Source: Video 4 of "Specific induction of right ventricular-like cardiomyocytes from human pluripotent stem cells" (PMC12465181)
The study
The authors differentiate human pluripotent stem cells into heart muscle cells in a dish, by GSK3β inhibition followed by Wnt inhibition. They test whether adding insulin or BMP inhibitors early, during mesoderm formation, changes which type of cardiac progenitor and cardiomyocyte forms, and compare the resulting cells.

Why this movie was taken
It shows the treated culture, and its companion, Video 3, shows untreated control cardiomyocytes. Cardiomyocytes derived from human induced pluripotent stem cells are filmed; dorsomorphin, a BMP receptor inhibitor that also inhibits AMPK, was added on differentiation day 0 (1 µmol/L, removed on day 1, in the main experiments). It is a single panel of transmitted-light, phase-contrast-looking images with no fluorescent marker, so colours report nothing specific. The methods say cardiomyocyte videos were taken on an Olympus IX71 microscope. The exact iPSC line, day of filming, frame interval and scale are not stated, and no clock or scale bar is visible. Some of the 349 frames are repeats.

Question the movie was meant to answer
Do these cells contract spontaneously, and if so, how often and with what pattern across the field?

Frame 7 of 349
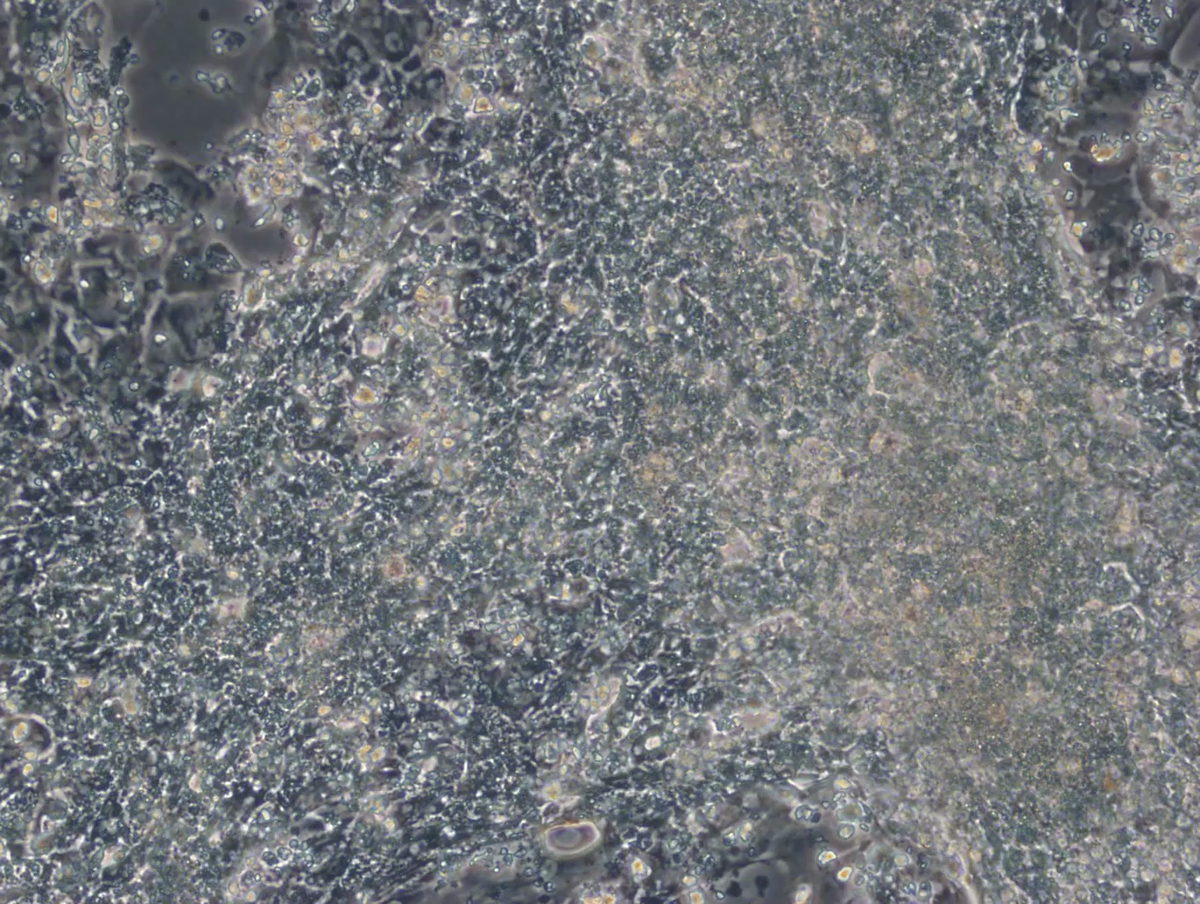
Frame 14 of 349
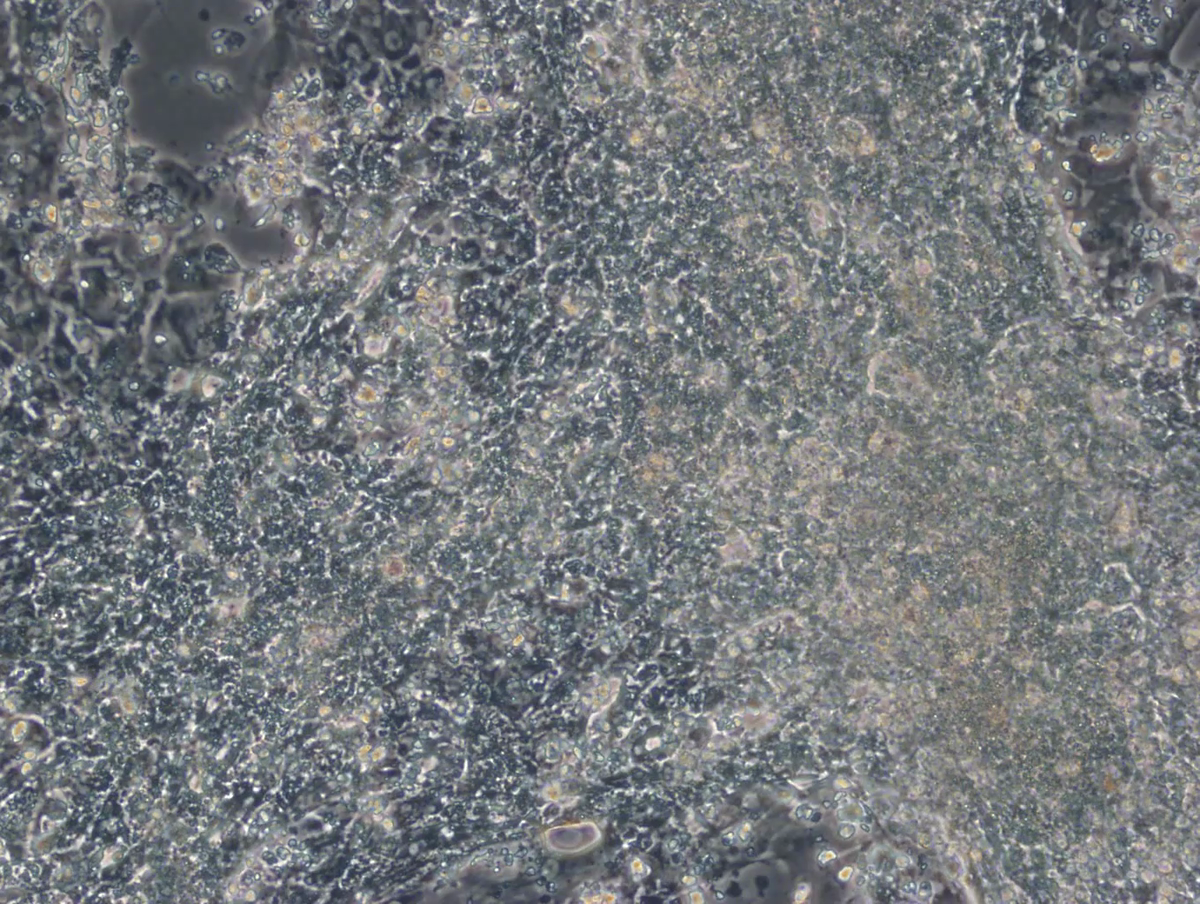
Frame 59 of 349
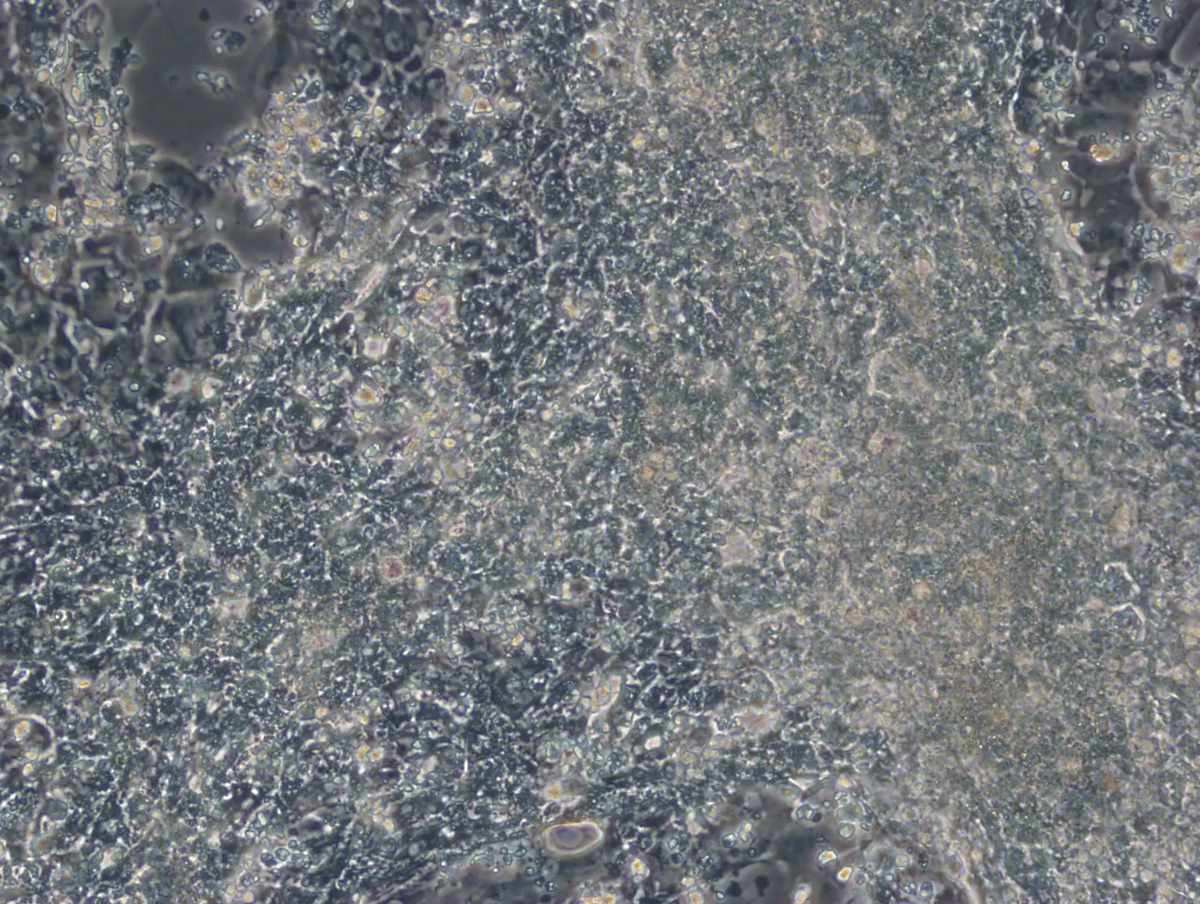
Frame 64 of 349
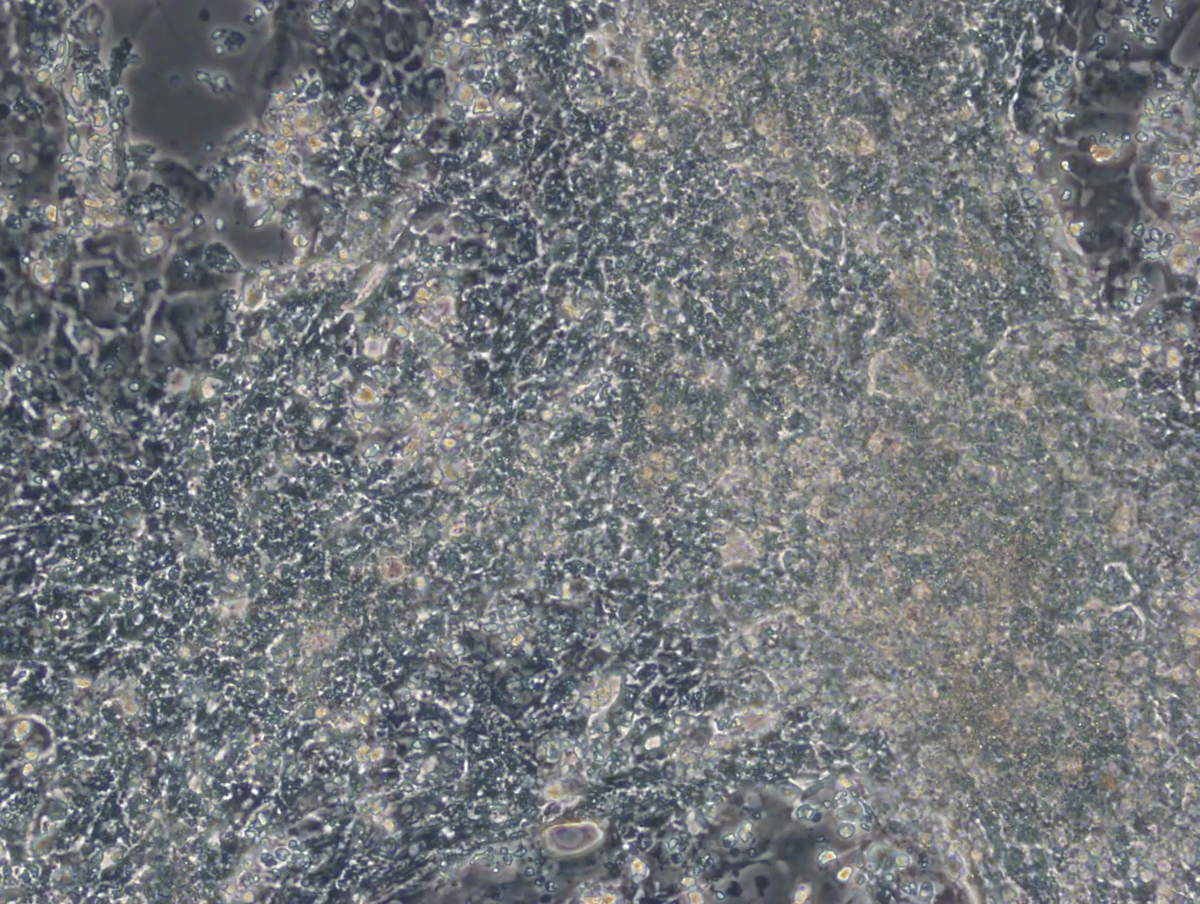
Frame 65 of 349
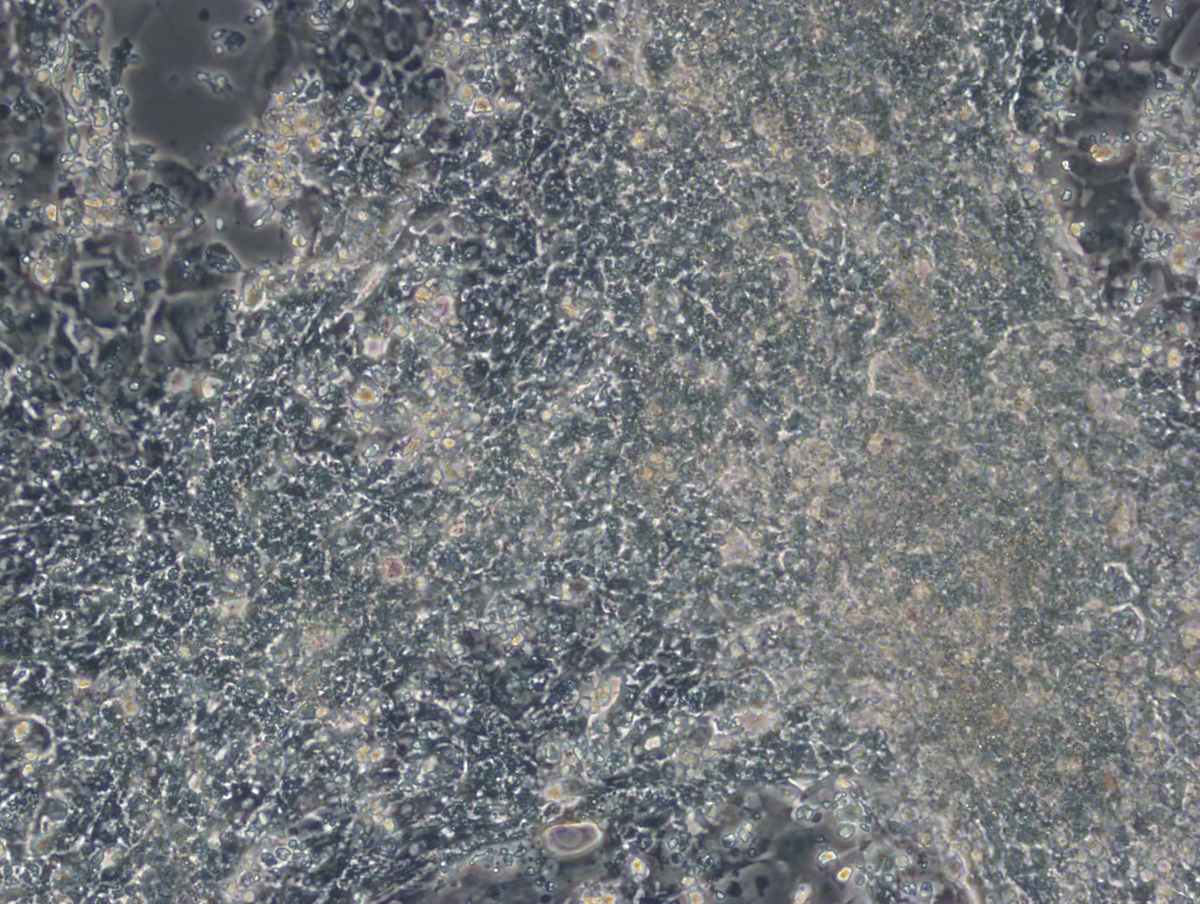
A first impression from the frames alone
The beat looks like a roughly five-fold time-stretched control beat, not one that is only slower or only longer. Here contractions last about 57-70 frames and onsets are 159 and 103 frames apart. The notes give about 12 frames and 26-27 frames for the control. Contraction length is therefore stretched about five-fold and the interval about four- to six-fold, so the fraction of each cycle spent contracted is broadly similar. A change of chamber type or repolarizing current would not have to scale systole and diastole together. A common factor would do so, such as cooler medium, slower kinetics throughout, or a different recording or playback rate. The similar scaling weakens a direct reading as a dorsomorphin effect until recording conditions are known. The irregular rests are not explained by a fixed stretch. The control values are not shown in these frames.

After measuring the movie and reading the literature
Treated heart cells hold each squeeze far longer
In one film of dorsomorphin-derived heart cells, each of three squeezes lasts almost five times longer than in the one control film and comes about five times less often, but the squeeze is held longer rather than simply played in slow motion; slow beating and longer contraction are already in the paper.

Three tests that would settle the cause cannot be run on these films: replicate dorsomorphin wells, a logged temperature, and pacing at a matched rate. The comparison is one field per arm.

The first reader's numbers are right. In Video 4 the sheet contracts three times, with onsets 159 and 103 frames apart and contractions of 55-62 frames. Video 3 beats every 27.04 frames; folding about 13 beats past the slow camera gives a 12.7-frame contraction. Contraction is 4.4-4.9 times longer, the interval 5.9 and 3.8 times. Pooled contracted fraction is 0.47 in both films, as the first reader suspected.

The common-factor reading fares less well. Both files show a new camera image every 6.404 frames, and their 13 and 3 beats match the paper's 12.7 and 3.67 per 15 s (Fig 6A), so different playback is unlikely. The equal pooled fraction hides 0.38 and 0.60 in the two complete cycles: contraction length hardly changes while the rest does. I then fitted the control waveform to each beat, stretched either everywhere or only between its edges. The second fits better in 3 of 3 beats, and the test picked the correct model in all 80 synthetic beats at the same sampling. Against this, neither model fits fully, the first beat relaxes slowly (17 frames, against 8-9 in the others), and rise is near the sampling limit.

The insulin film is the only other treated one. Its slow beat repeats, but the sheet is contracted at most 0.11 of the time, against 0.66 in its control. One complete contraction was counted, so this is a single counterexample to proportional scaling.

The paper already reports slower beating, longer contraction, longer calcium transients and longer APD90; APD20-70 do not differ, and 80% calcium decay shows no clear change. Its means are not proportional: interval 3.5-fold, contraction 1.47-fold. Video 4 is therefore extreme: about 2.5 s per contraction if the clip is 15 s, against 1.1 s in Fig 6J.

Cause is untested. Low HCN4 for rate is the authors' suggestion; slower calcium removal for the hold is mine. Cooling is not excluded, since filming temperature is not stated and need not slow every phase equally, although patch recordings at 36 C also show slower DM beating. Rate dependence probably contributes. Sorted second-heart-field cells had shorter action potentials and cycles, so this is not a settled lineage trait.

Verdict: numbers confirmed; caution about a drug effect fair; single stretch factor not supported; mostly in the source paper.

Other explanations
(a) Different playback or export rate: about 3%. Against: same cadence, frame count, and Fig 6A rates. A different camera interval written at the same export cadence is not wholly excluded.
(b) Cooler dish or globally slow kinetics: about 10-15%. For: equal pooled contracted fraction (0.47 vs 0.47); temperature of filming not stated; beat 1 relaxation. Against: uniform stretch loses in 3 of 3 beats; patch recordings at 36 +/- 1 C still show a lower DM rate, about 40 vs 23 bpm (Fig 7C). Cooling need not slow every phase equally, so the shape test does not exclude it.
(c) Long contraction only because the rate is slow: about 15% as sole cause, probably contributory. For: third contraction, after the shorter rest, is shorter (55 vs 62), within sampling error. Against: the insulin film has a longer interval with little lengthening; Ca transients under 0.2 Hz stimulation are slower in DM to peak and 50% decay (Fig 6E, F), though 80% decay shows little difference and no p value (Fig 6G), and APD20, 50 and 70 are not different (Fig 7C).
(d) Aliased control: about 3%. The 27-frame fold gives fast rise and slower fall and matches Fig 6A.
Rivals (b) and (c) can coexist with the best explanation, so figures need not sum to one.

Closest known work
Nearest: PMC12465181 (source, opened). Same films; slower rate, longer contraction, Ca transient and APD90. Left as new: only the shape and scaling detail of one film and its mismatch with Fig 6J.
PMC8722677 (opened): sorted hESC first- vs second-heart-field cells; second-heart-field cells had SHORTER action potentials and cycles, opposite to the DM film.
PMC11191368 (opened): retinoic-acid LV/RV engineered tissues; lowest beat rate in the LV-like group, also opposite.
PMC7511828 (opened): contraction and relaxation of hiPSC-CM sheets under pacing at 37 C; no RV or BMP comparison.
PMC5805275 (MUSCLEMOTION; search abstract only): the tool used.

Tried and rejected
First block tracking failed on an unsupported argument, rerun in a check. Spliced loop: the three DM beats are similar, not copies. Spikes every 24 frames treated as codec keyframes. Control drift removed with a polynomial fitted to rest. 8.4-frame control alias examined and rejected on outside evidence. Rise time could not be used for beat 1 (film starts at its onset) and is near the sampling limit in the others. Region-to-region timing in Video 4 is not resolved: quarters agree within one camera image. Temperature searches gave no direct cooling test. Draft contracted fraction for the 103-frame cycle corrected from 0.54-0.56 to 0.60.

